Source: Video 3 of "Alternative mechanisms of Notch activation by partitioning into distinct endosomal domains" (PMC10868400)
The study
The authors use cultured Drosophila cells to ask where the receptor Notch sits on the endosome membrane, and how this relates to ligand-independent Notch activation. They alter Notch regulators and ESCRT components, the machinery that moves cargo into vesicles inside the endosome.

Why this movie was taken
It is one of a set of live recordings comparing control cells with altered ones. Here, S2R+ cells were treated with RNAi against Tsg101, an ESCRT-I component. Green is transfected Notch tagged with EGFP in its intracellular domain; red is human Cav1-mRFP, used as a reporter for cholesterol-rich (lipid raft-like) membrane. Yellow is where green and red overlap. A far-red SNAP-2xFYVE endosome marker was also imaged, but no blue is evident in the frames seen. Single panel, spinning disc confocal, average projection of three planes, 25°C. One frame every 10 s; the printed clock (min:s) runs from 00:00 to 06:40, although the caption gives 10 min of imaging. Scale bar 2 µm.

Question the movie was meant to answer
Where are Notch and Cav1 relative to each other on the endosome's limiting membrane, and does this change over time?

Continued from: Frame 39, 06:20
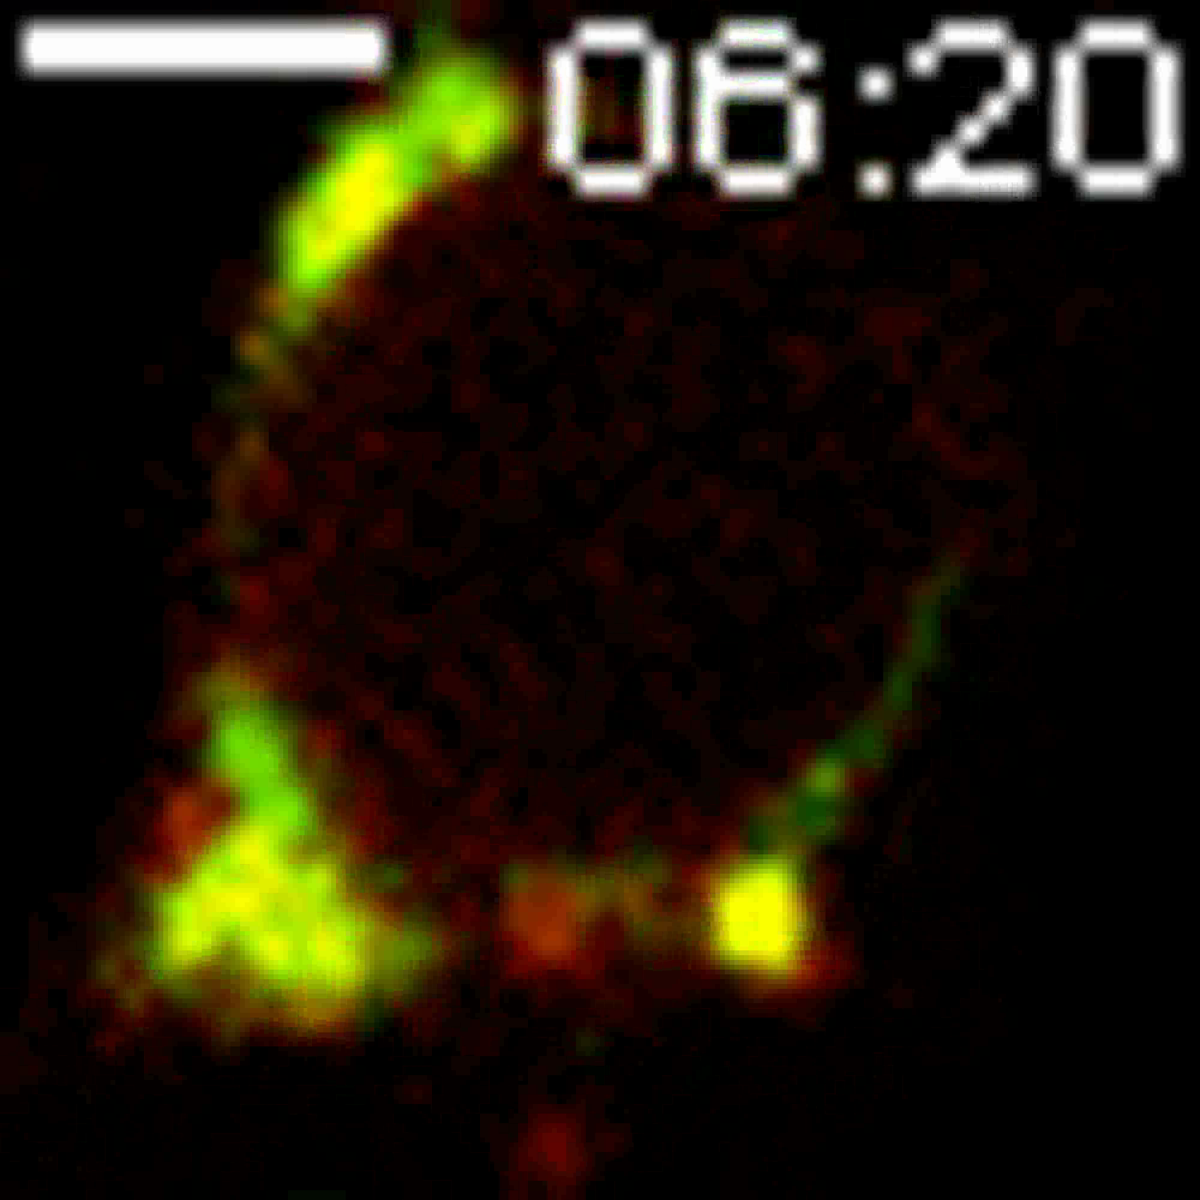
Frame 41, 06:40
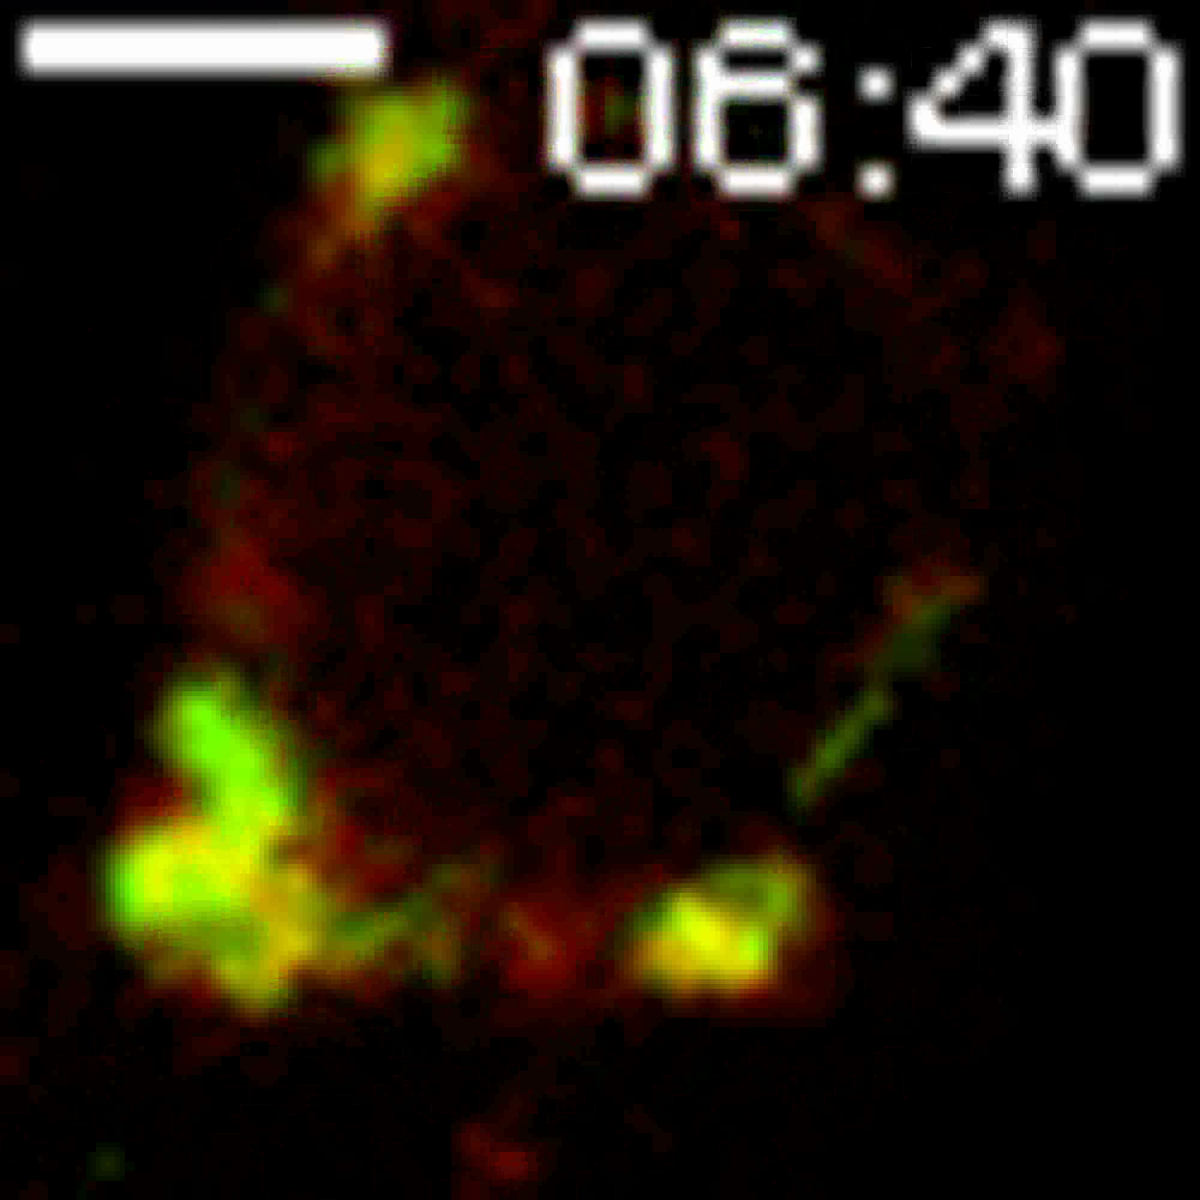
The endosome rearranges its Notch/Cav1 membrane to the end of the recording without settling into one pattern. By 06:30 the mixed cap lengthens, and a thin mixed strand links it to the Notch strand at the corner. By 06:40 the cap is small and dim and the strand is mostly lost, leaving faint Cav1. Both labels fall within 10 s while the corner stays intense, so local tilt out of the imaged planes is likelier than cleavage or inward sorting, though lateral flow remains possible.

The corner cluster separates into a Notch-weighted limb, a mixed lobe and a Cav1-richer edge. The compact focus broadens and its Notch strand appears detached, with Cav1 at the strand's far end.

Across the movie, Notch and Cav1 mostly rise and fall together along the rim (correlation about 0.8–0.97 in every frame), but they never fully coincide: a few domains stay weighted to one protein. Notch is detectable on anything from just under half to nearly all of the visible rim. A comparison with control endosomes is needed to attribute this behaviour to Tsg101 loss.

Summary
Tsg101 belongs to ESCRT-I, which helps move ubiquitinated cargo into intralumenal vesicles. In other work, Drosophila cells lacking this step accumulate Notch in endosomes and signal without ligand (PMC3981749). In this Tsg101-depleted cell, Notch stays visible on the rim of one large endosome throughout, and I see none sorted inward, though quenching or degradation of EGFP inside could hide it.

Notch and Cav1 begin in several shared patches (00:00). The largest domain persists to 01:10, then is lost from view by 01:20, as the endosome shifts by about 0.35 µm and a mixed cluster strengthens beside the neighbouring labelled membrane. The endosome tapers toward that site from 02:00. A Notch-weighted body appears there at 02:10 and is intense from 02:40, then elongates, beads and rounds up (03:40–05:30) before merging into the corner cluster by 06:20. A compact mixed focus lasts from 03:20 to the end, dimming around 05:10–05:50, probably by moving through focus. Both domains probably belong to a fluid membrane, but docked vesicles remain possible.

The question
The movie answers this partly. Notch and Cav1 mostly share the limiting membrane: around the rim their signals rise and fall together in every frame (correlation about 0.9 on average, and similar where neither signal is saturated). The overlap is never complete. The body beside the corner keeps about 1.5–2 times the Notch-to-Cav1 signal of other rim membrane for minutes. A Cav1-dominated patch lasts about 10 s on the far side (00:50), and Cav1-rich, Notch-poor membrane lies at the corner at 04:10 and 05:00. At 06:40 the corner holds Notch-weighted, mixed and Cav1-richer parts together. The general shift from Cav1-weighted to balanced signal in the first 20–30 s is probably mRFP bleaching.

The relationship changes over time, with domains altering in composition, position and size within 10–20 s while some persist for minutes. The average projection of three planes cannot separate lateral flow from tilt or docked vesicles, and saturation hides exact ratios.

In the study's control recording, Notch and Cav1 patches travel together around an endosome only about 2 µm wide, whose lumen is filled with Cav1; here the endosome is larger and the lumen dimmer than the rim. In the companion Shrub-knockdown and Vps4EQ recordings the two proteins are much less correlated along the rim (about 0.2 and −0.1). Each recording shows one endosome, and imaging depth differs, so these contrasts cannot yet be assigned to the treatments.

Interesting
1. Visible Notch becomes patchier, but not steadily. It covers nearly all of the visible rim at 01:20, about 60% at 01:50, over 90% at 02:40, about half at 05:30–06:10, and 74% then 55% in the last two frames. Small domains may coarsen into larger ones, but the rapid recoveries point to focus and tilt as well as dimming label. Confidence is low. Fast volumetric imaging with bleach correction, with and without cholesterol depletion, would test this.

2. The endosome changes from round (00:00, 01:20) to tapered (from 02:00) and angular (03:40 onward), with label gathering at its corners. Contacts or motors may pull there and trap Notch-bearing membrane. I am confident of the shape change, but not its cause. Imaging microtubules, ER and neighbouring endosomes, then acutely depolymerising microtubules, would test it.

3. The Cav1-mRFP signal in the lumen falls by more than half within 80 s, then slowly to about a fifth of its start by 06:40. A fast early fall also occurs in the control and Deltex recordings, so bleaching is the likeliest cause, and degradation of lumenal Cav1 need not be invoked. Varying the frame interval would confirm this.

